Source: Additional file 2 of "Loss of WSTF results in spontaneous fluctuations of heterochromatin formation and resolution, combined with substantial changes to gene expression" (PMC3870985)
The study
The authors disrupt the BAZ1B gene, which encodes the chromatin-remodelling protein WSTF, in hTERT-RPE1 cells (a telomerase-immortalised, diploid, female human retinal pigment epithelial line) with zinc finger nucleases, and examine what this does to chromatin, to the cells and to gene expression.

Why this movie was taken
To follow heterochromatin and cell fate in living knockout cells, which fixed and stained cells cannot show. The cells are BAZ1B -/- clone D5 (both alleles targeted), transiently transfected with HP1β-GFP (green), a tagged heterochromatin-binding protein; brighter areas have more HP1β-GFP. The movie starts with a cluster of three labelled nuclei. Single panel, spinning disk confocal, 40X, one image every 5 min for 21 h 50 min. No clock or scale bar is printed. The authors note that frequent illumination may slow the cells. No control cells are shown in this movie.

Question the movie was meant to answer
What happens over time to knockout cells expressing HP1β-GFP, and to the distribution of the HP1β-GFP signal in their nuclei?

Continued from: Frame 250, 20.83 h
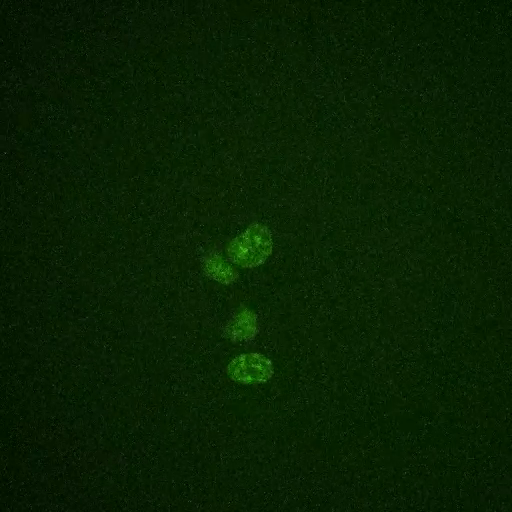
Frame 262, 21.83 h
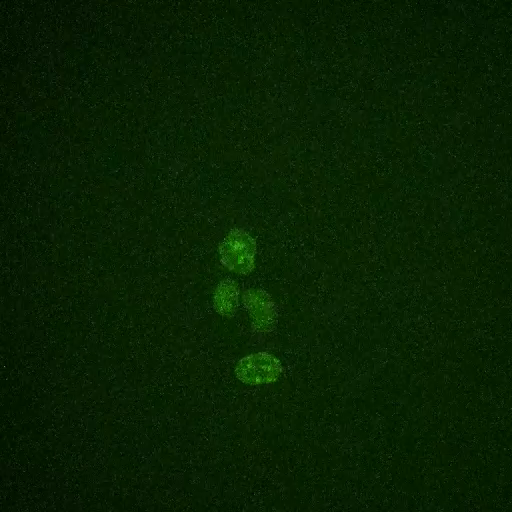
The daughter cells come back together as their nuclei continue to settle into early G1. The daughter beside the formerly lobed nucleus slides away and turns, while its sister elongates toward it. The sisters end about 40% closer, mostly by 21.33 h, and nearly touch. Newly spread cells crawling past each other would explain this; failed cytokinesis with two nuclei in one cell is also possible, because cell edges are invisible.

The elongated daughter regains a projected area close to that of the oval nucleus, so my earlier reading that expansion had stopped was premature, and its compact outline was probably tilt. Three hours after anaphase HP1β-GFP is nuclear but still lacks strong foci in both, as in their parent.

The formerly lobed nucleus swings its long axis, mostly after 21.50 h, carrying its foci along, which remain weaker than in the first hours; the oval keeps its own. Over almost 22 hours one of three knockout cells entered mitosis and none died. HP1β-GFP did not change uniformly: two nuclei lost strong foci between about 2 and 6.5 h, one of them later dividing and the other partly recovering, while the third stayed constant. Without controls, this cannot yet be assigned to WSTF loss.

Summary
HP1β binds methylated histone H3 lysine 9 and exchanges within seconds, so HP1β-GFP foci report regions where binding sites are concentrated. Three interphase nuclei lacking WSTF begin with foci of differing strength. The two with strong patches lose them: brightest chromatin falls from about 2.4 to 1.4 times the nucleoplasm in one, fading from 2 to 6.3 h, and from about 2.4 to 1.65 in the other, mostly from 3.6 to 6 h. Total signal changes little and nucleoplasmic signal rises slightly. The oval nucleus keeps its finer foci at steady contrast, near 1.5 to 1.6. Meanwhile migration and cytoskeletal forces probably move, rotate and deform the nuclei; one folds, smooths and refolds, its foci recovering partly to about 1.9. The nucleus that faded most shows only faint spots at about 9 to 10.5 h and 15 to 17.7 h. It becomes small, round and uniform at 17.90 h, its outline is gone by 18.07 h, and its cell rounds up. HP1β-GFP gathers on two chromosome masses at 18.82 h, probably as dephosphorylation restores binding. Two daughter nuclei expand and persist to 21.83 h without strong foci. The other two cells do not divide during the movie.

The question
Cell fate is clear for this small sample: one of three cells divides (17.90 to 18.82 h), both daughter nuclei persist, and none dies. Failed cytokinesis cannot be excluded, and 22 hours is too short to call the other two arrested.

For distribution, strong foci fade in two nuclei without cell death or division, and HP1β-GFP stays nuclear. Bleaching or general defocus would not spare the oval nucleus or leave edges sharp, and nuclear shape is not enough: the dividing cell's nucleus had much stronger foci early than later at equal projected area. I conclude that HP1β probably redistributed from foci to nucleoplasm. A single optical section leaves some doubt, because patches could leave the plane together. Companion movies of the same clone show both directions, with foci strengthening in one and described as resolving in another, so heterochromatin foci appear to form and dissolve in these cells. A review of BAZ1B also describes transient heterochromatin blocks in knockout cells that resolve before the cycle proceeds (PMC8536118), though it may draw on this same work. Without control cells, this movie alone does not tie the change to WSTF loss.

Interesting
First, the nucleus that loses its foci most completely is the one that divides, about 12 hours later, while the oval nucleus, steady throughout, does not. Dissolving heterochromatin could be needed before the cycle resumes, or both could follow from S or G2 phase. One cell cannot decide. HP1β-GFP with a PCNA reporter and a DNA marker, in z-stacks of knockout, parental and rescued cells, would test it.

Second, the formerly lobed nucleus keeps one or two foci after its other patches fade. In female RPE1 cells H3K9me3 and HP1 occupy much of the inactive X (PMC3498190), so a surviving focus could be that chromosome. This is a guess, since nothing here marks it; XIST RNA or macroH2A staining of the same nuclei would test it.

Third, nuclei fold, narrow and recover. The lobed nucleus refolds while keeping foci, and the oval narrows by about a fifth during its fastest run and then recovers. The reshaping is clear; a soft lamina, tilt or strong cytoskeletal pressure is a guess. Imaging lamin, actin and microtubules, and disrupting LINC complexes, would separate these causes.

Both daughters still lack strong foci three hours after anaphase, resembling their parent. Clustering may normally be slow, or sisters may inherit a similar chromatin state. Defocus could hide foci, so following sister pairs in three dimensions beside wild-type cells is needed.

